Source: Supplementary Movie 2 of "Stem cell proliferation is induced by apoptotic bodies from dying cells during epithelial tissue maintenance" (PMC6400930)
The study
The authors damage some of the basal stem cells in the tail fin epidermis of living zebrafish larvae, about 4 days old, and film how the tissue responds. A GAL4 line drives the enzyme nitroreductase fused to mCherry in roughly 75% of p63-positive basal cells; adding the prodrug metronidazole (10 mM, 4-5 h) triggers apoptosis in cells that carry the enzyme.

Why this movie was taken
It follows labelled cells at close range in the epidermis after apoptosis was induced. Magenta is nitroreductase-mCherry, marking enzyme-expressing cells and material derived from them. Green is p63:EGFP, marking p63-positive basal stem cells. A cell can carry both labels and then looks whitish. Single panel, maximum-intensity confocal projection; no clock or scale bar is visible in the frames seen. The supplement states one image every 10 min for 2 h, but the file has 34 frames, more than that implies, so the time per frame is uncertain.

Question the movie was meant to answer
What happens to the magenta-labelled material over time, and how do nearby green cells behave in relation to it?

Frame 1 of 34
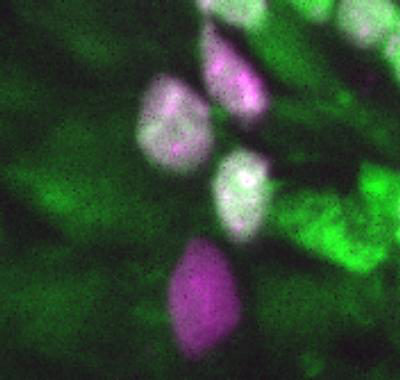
The larval tail fin epidermis is a thin bilayer: flat periderm cells cover p63-positive basal stem cells, which sit on the basement membrane and divide to renew the sheet. Nitroreductase converts metronidazole into a toxic, DNA-damaging product, so enzyme-carrying cells should die while enzyme-negative neighbours survive. The experiment asks what becomes of the dying cells' material. In other epithelia, apoptotic cells are extruded or break into bodies that phagocytes or neighbouring epithelial cells engulf, and they can also send signals that trigger division.

Here the targeted cells still look whole. Several compact cells carry both p63:EGFP and nitroreductase-mCherry, identifying them as enzyme-expressing basal cells. Their rounded or tapered outlines and separation from one another fit early apoptotic shrinkage, and bright mCherry patches inside may be condensing or vesicular material, but neither proves death. One larger cell has smooth, even mCherry and little visible EGFP; it may have lost EGFP or never expressed much.

Around them lie enzyme-negative basal cells, many dim and spread. A brighter, irregularly lobed EGFP cell almost touches one double-labelled cell, making it a candidate for engulfing debris. No clearly free apoptotic bodies are visible, and a single projected frame cannot show whether any mCherry lies inside a neighbour.

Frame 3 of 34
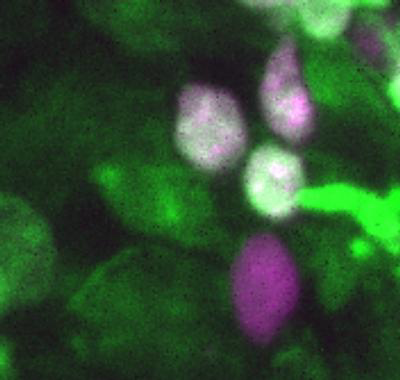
The enzyme-negative basal cell beside the double-labelled cells reorganises sharply. Its broad, lobed body barely changes at first, then appears as a compact, very bright EGFP arm whose blunt tip meets the nearest double-labelled cell. This makes it a stronger engulfment candidate: actin-driven protrusion probably lets it probe a neighbour exposing "eat-me" signals such as phosphatidylserine. A cell contracting while still attached could look similar, and contact in a projection does not prove touching membranes.

The contacted cell rounds up from an elongated oval, and the three double-labelled cells sit closer together, consistent with cortical contraction or tissue rearrangement early in death. All three keep their mCherry patches, and the larger mCherry-only cell stays intact, so neither fragmentation nor transfer of material is evident. The whole group moves together and new EGFP cells come into view, so tissue drift or a focus change contributes to this abrupt step, and the arm's extension speed cannot be judged.

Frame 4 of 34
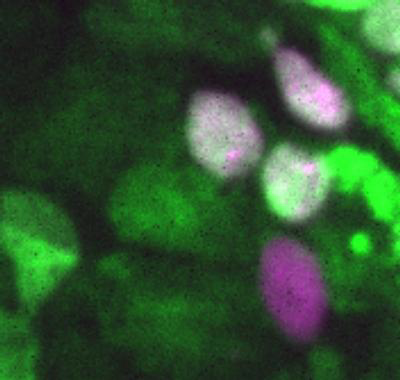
The bright EGFP cell keeps its contact with the double-labelled cell while remodelling its arm. The slender process becomes shorter, thicker and lobed, and its contact moves along the target's edge. This fits a motile cell probing the target's surface, with actin probably pushing out some lobes as others retract. However, the knobby outline and the small EGFP sphere nearby, already present before, could also mean this cell is itself blebbing. Its mCherry is no stronger than the crosstalk seen in other EGFP cells, so it probably carries little or no enzyme.

In the contacted cell, the mCherry patches concentrate on the side facing the arm, where one spot stands out while fainter ones remain. All of this lies within that cell, so no transfer is shown. The upper double-labelled cell now has a small, pale body at its tapered tip, possibly a budding fragment or a retracting tail. The mCherry-only cell remains smooth and intact.

A second, dimmer and broader EGFP basal cell, lobed one frame earlier, now has a smooth outline just below the third double-labelled cell, making it another potential phagocyte. The group's shared shift is probably tissue drift.

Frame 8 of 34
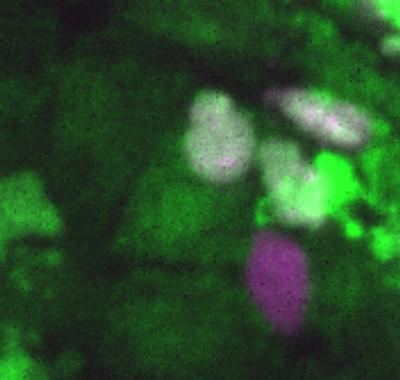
The bright EGFP cell moves from touching its double-labelled neighbour to overlapping it. Its contact first broadens and turns jagged, then a bright EGFP region spreads over the near half of the target, whose rounded body becomes indented and two-lobed. A small EGFP patch also appears on the target's far side. This is what a phagocytic cup closing around a dying cell might look like, with actin probably driving the advancing rim, but the far patch has no visible link to the bright cell, and a projection cannot separate wrapping from lying above or below.

The target's mCherry stays inside its own outline, with its main spot still present under the EGFP and several smaller ones beside it, so uptake is not shown. Small EGFP bodies around the bright cell keep blebbing or fragmentation possible.

Meanwhile the broad, dimmer basal cell comes to border about a third of the third double-labelled cell's outline, around its base, a quieter contact that could also precede engulfment.

The upper double-labelled cell's pale tip lengthens into a curved tail, then shortens while staying attached, favouring a retracting process over the budding fragment suggested earlier. The mCherry-only cell remains intact.

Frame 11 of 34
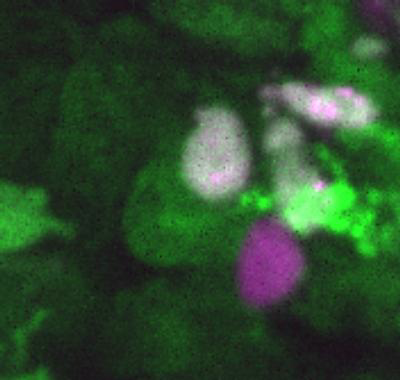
The double-labelled target stretches out and begins to pinch while the bright EGFP cell spreads further over it. It forms a dim, rounded head joined by a paler neck to the covered part, consistent with early apoptotic fragmentation or with pulling by its neighbour. Its compact mCherry spot lies at the edge of the overlap and does not show uptake.

The bright cell's free edge breaks into knobs. Its smooth body slides into the overlap and then bristles with beaded processes, one reaching toward the upper double-labelled cell. Vigorous actin-driven probing during engulfment could do this, but strings of round beads also suit blebbing in a cell that is itself dying.

The broad, dimmer basal cell advances more quietly. Its EGFP now lines nearly half of the third double-labelled cell's outline, cradling the base, while that cell narrows to a pear shape with a knob at its tip. This fits an early phagocytic cup, although the basal cell could simply lie underneath.

The upper double-labelled cell's mCherry brightens only as much as the other labelled bodies do, so this is not evidence of condensation. The mCherry-only cell becomes rounder without losing projected area and stays smooth.

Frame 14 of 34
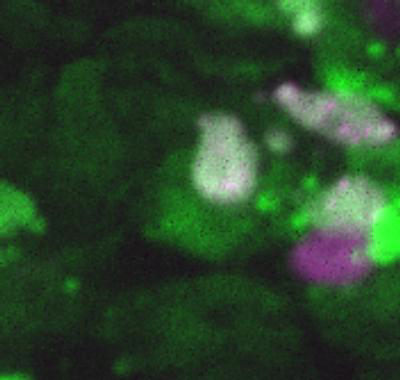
The bright EGFP cell draws off its double-labelled target and the target sheds a fragment. EGFP covering the target splits into lobes, shifts to its far side, then gathers into a compact, smoother mass. The uncovered target is still a rounded body containing mCherry spots, so the phagocytic cup suggested earlier did not close around all of it; this was either incomplete engulfment or mere overlap.

The target's paler neck thins and disappears, leaving its head as a dim sphere about a third of the parent's width. This is the best candidate so far for an apoptotic body, although a tether too faint to see could persist. EGFP beads also stay behind as the bright cell moves off, so shedding by that cell remains plausible.

The broad basal cell keeps cradling the pear-shaped cell and its EGFP begins to edge up the flank farther from the bright cell, while one EGFP bead settles against the opposite side of the base.

Late in the interval the target and mCherry-only cell shift together with the bright cell, away from the pear-shaped cell, perhaps by traction or local contraction. The mCherry-only cell flattens, and a pale notch appears beside the bright cell, suggesting compression or overlap. No mCherry transfer is shown.

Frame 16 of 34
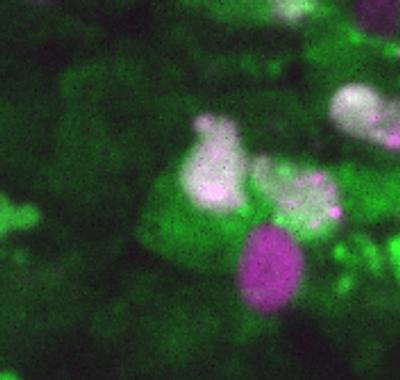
The bright EGFP cell gives up its target. It briefly sits below the contacted double-labelled cell, then largely disappears, leaving scattered EGFP beads and a bright remnant at the field's margin. Departure with shedding or outright fragmentation fits better than stable engulfment.

The contacted cell, already patchy, now shows bright mCherry spots along one edge, probably condensed or vesicular material. mCherry brightens in every labelled body at once, so the gain itself is optical. Its shed sphere first stands alone with no visible tether, supporting an apoptotic body, then is lost from its place as the cell arrives beside the pear-shaped cell. The contacted cell now bears a dim lobe facing that neighbour, which could be the sphere touching it again; uptake is not shown. The knob on the pear-shaped cell was there before and belongs to it.

The mCherry-only cell swings round and regains a smooth oval, so its earlier notch was probably overlap or compression. The broad basal cell stays under the pear-shaped cell's base and one flank and now also borders the target, making it the steadier engulfment candidate.

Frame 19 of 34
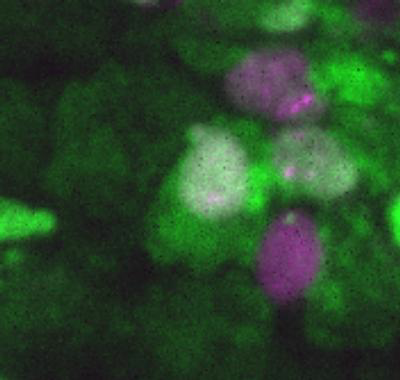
The broad EGFP basal cell extends around the pear-shaped double-labelled cell, strengthening its case as a phagocyte. EGFP first cradles the base and one flank, then appears along the opposite flank as a brightening lobe and spreads toward the tip. The enclosed cell loses its neck and becomes egg-shaped, though its knob remains. Actin-driven cup extension could produce this rim. However, the bright lobe is about twice as bright as the rest of the host's rim and sits where EGFP beads had gathered, so part of it may be docked debris, and a projection cannot show closure.

The upper double-labelled cell comes back in from the field's margin beside the contacted cell and loses over four-fifths of its EGFP, but only about a fifth of its mCherry relative to the pear-shaped cell. A bright mCherry rod lies at its edge. No host visibly encloses it, so this loss probably reflects leakage or breakdown in a dying cell, or the end of overlap with an EGFP neighbour; acid quenching in an unseen phagosome is possible but not needed.

The contacted cell rounds, then broadens, with fewer but still bright mCherry spots. A small pale body comes to overlap the intact mCherry-only cell; uptake remains unproven.

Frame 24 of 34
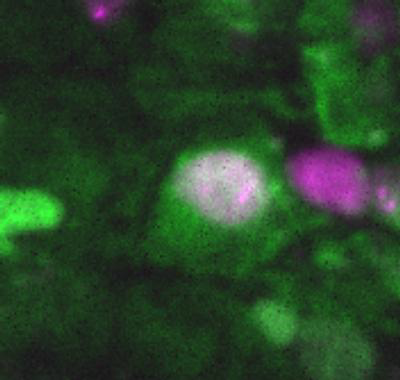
The broad EGFP basal cell now appears to surround the double-labelled cell it was cradling, the strongest case for engulfment so far. Its bright flank lobe shrinks to a bead and dims while EGFP reaches over the tip, ending as a nearly continuous rim, thinnest there, around a smooth, round body of unchanged size. Actin-driven cup closure followed by rounding inside a phagosome would fit, though the projection cannot show sealing. The knob merges into the outline.

The enclosed body's shift toward mCherry comes from a late rise shared by the mCherry-rich neighbours, while its EGFP falls only slightly, so it is not evidence of acid quenching.

Beside the host the targets exchange places. The contacted cell flattens between two mCherry-rich cells, then is lost abruptly. The spotted body that takes its place matches, in mCherry brightness and texture, the upper cell that was losing EGFP, and its EGFP is now down to background level while it lies outside the host's rim. A dying cell can therefore become mCherry-only without visible uptake. At the end a brighter, smooth cell, matching the original mCherry-only cell, sits beside the host instead. The granular body at its far side is probably the spotted cell moving away.

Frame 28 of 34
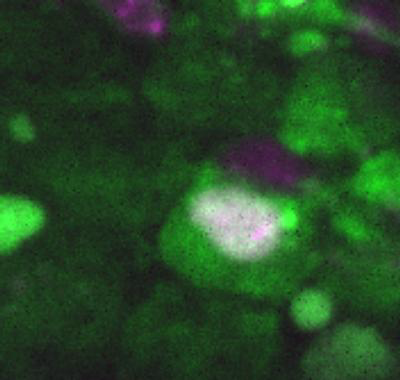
The broad EGFP basal cell and the double-labelled body it surrounds behave as one unit, shifting together with the rim of EGFP largely preserved. This persistence strengthens the engulfment reading, though sealing remains unproven. The host's outline becomes more compact and rounded while its cargo turns from round to a tapered oval of about the same area, perhaps squeezed by cortical contraction. EGFP on the cargo's flank gathers into a small, bright bead, which could be concentrated host cytoplasm or a separate fragment docked there.

The cargo stays whole, keeps its mCherry spot and regains some EGFP relative to mCherry, so neither acidification nor digestion is evident.

The mCherry-only neighbour rounds up and dims somewhat more than the cargo. Between the last two frames it is gone, and a faint, flattened, spotted body lies against the host's edge, about a body width away and with only a third of its mCherry relative to the cargo. The surrounding tissue also changes abruptly in that step. Sudden leakage from the dying cell is possible, but the different place and texture favour a different body coming into view as the first moved away or left the focal range. Nearby, a small EGFP body rounds into a sphere, probably an apoptotic body or a detached, rounded cell.

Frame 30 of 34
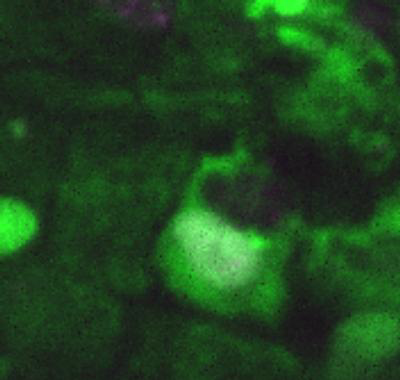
The basal cell holding the double-labelled cargo now seems to reach for a second target, the faint mCherry body at its edge. It first raises a thin curved arm along one side and a pointed lobe on the other, forming a cup. The arm then lengthens and hooks over the body with a branched tip, while the opposite lobe shrinks. Actin-driven phagocytic extension would fit, but the cup stays open, and an attachment stretched as neighbours pull away could look similar. In zebrafish embryos, epithelial cells clear apoptotic targets with both phagocytic cups and arm-like protrusions [PMC13522565].

In the last frame mCherry falls by half or more in the faint body, the cargo and a distant labelled cell at once, while EGFP stays bright and sharp. This is a change in mCherry excitation or detection, so neither the body's near-loss of signal nor the cargo's shift toward EGFP reports leakage, digestion or pH.

The small EGFP sphere vanishes without visible uptake, and dark gaps open beside the host as neighbours rearrange, consistent with local loss or displacement of cells.

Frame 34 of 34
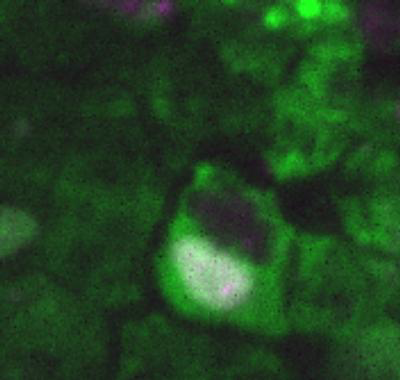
The basal cell nearly closes its cup around the second target, the clearest engulfment sequence in this movie. EGFP first extends across the top of the faint mCherry body, then down its open side, where a bright lobe thins into a nearly continuous rim, still faint in places. A small knob remains where the arm had reached. Actin-driven extension followed by rim fusion would produce this order, although the projection cannot show membrane sealing or exclude cytoplasm spreading over the body.

The host now appears to hold two separate bodies, one double-labelled and one faint, with no sign that they fuse. The faint body keeps weak mCherry and a spot near one end. Its mCherry recovers together with the cargo's and stays at a similar small fraction of it, so no progressive leakage or breakdown shows. The cargo keeps strong EGFP and becomes slightly slimmer, which fits squeezing beside the second body as well as early compaction; digestion remains unproven.

A neighbouring EGFP cell comes to border the host's flank, partly filling the earlier gap. The host does not divide.

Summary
Nitroreductase turns metronidazole into a toxin, so enzyme-carrying basal stem cells die and the surviving bilayer must clear them. At the start (frame 1), compact labelled bodies lie among spread EGFP cells. They look whole, but by frame 34 two bodies fit inside one basal cell, so they were more likely shrunken corpses or large apoptotic bodies.

A very bright EGFP cell contacts and overlaps one body (frames 3-11), then withdraws and leaves EGFP beads (frames 14-16) without stable uptake. That body stretches and sheds a small sphere (frames 8-15), the clearest apoptotic body. A broader, dimmer basal cell lies beside another body from frame 4, borders its base by frame 8, cradles nearly half its outline by frame 11 and appears to surround it by frame 24. Host and cargo then move as one unit (frame 28). The host next hooks over a faint mCherry body (frames 29-30) and nearly encircles it by frames 33-34. Actin-driven cups probably do this work, but actin is unlabelled. The second uptake took about 20 min if the file spans the stated 2 h, or nearer an hour at the stated 10 min per frame; the first took roughly three times as long.

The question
Partly answered, with good support for engulfment. Some nitroreductase-mCherry material ends up within the outline of a p63:EGFP basal cell, which extends around one double-labelled body (frames 8-24), keeps it while moving (frames 24-34), and then nearly closes over a fainter mCherry body (frames 29-34). Nearby basal cells therefore probably act as phagocytes. Later work with this ablation line also reports p63-positive cells engulfing apoptotic vesicles and corpses [PMC11578469]. Other mCherry bodies shift or leave view without a traceable fate. The projection cannot prove that phagosomes sealed. The second body's origin is uncertain, because the neighbour it replaces between frames 27 and 28 was brighter, smoother and a body width away. mCherry flickers across the whole field (dips at frames 8, 12, 19 and 30), so single-frame colour shifts say nothing about pH or digestion. The host does not divide here. In the paper's Supplementary Movie 3, a p63:EGFP cell with mCherry inclusions rounds up and divides, so the proliferative response must be judged there.

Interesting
One basal cell apparently takes up two bodies in sequence. Some stem cells may be primed phagocytes, or this one may simply have been nearest. I am fairly confident of the sequence, less so of priming. Counting uptakes per cell in 3D stacks with a membrane marker, against a random-encounter model, would test this.

One double-labelled cell loses nearly all its EGFP between frames 13 and 21, yet only about two-fifths of its mCherry relative to the engulfed cargo, with no host visible around it. The cargo keeps strong EGFP to the end. EGFP loss may therefore happen in dying cells before uptake, and mCherry-only bodies need not have been in an acidic phagosome. The contrast is clear but its cause is not: leakage, degradation, uptake by an unseen cell, or changing overlap. A pH reporter with bafilomycin treatment, in 3D, could separate these options.

The very bright EGFP cell contacts a body, then becomes knobby and leaves beads, some of which may dock on the later host. It carries no mCherry beyond crosstalk, so a failed phagocyte or a dying bystander is likelier than an enzyme-rich target. My confidence is low because it leaves view. A caspase reporter and annexin V would help decide.

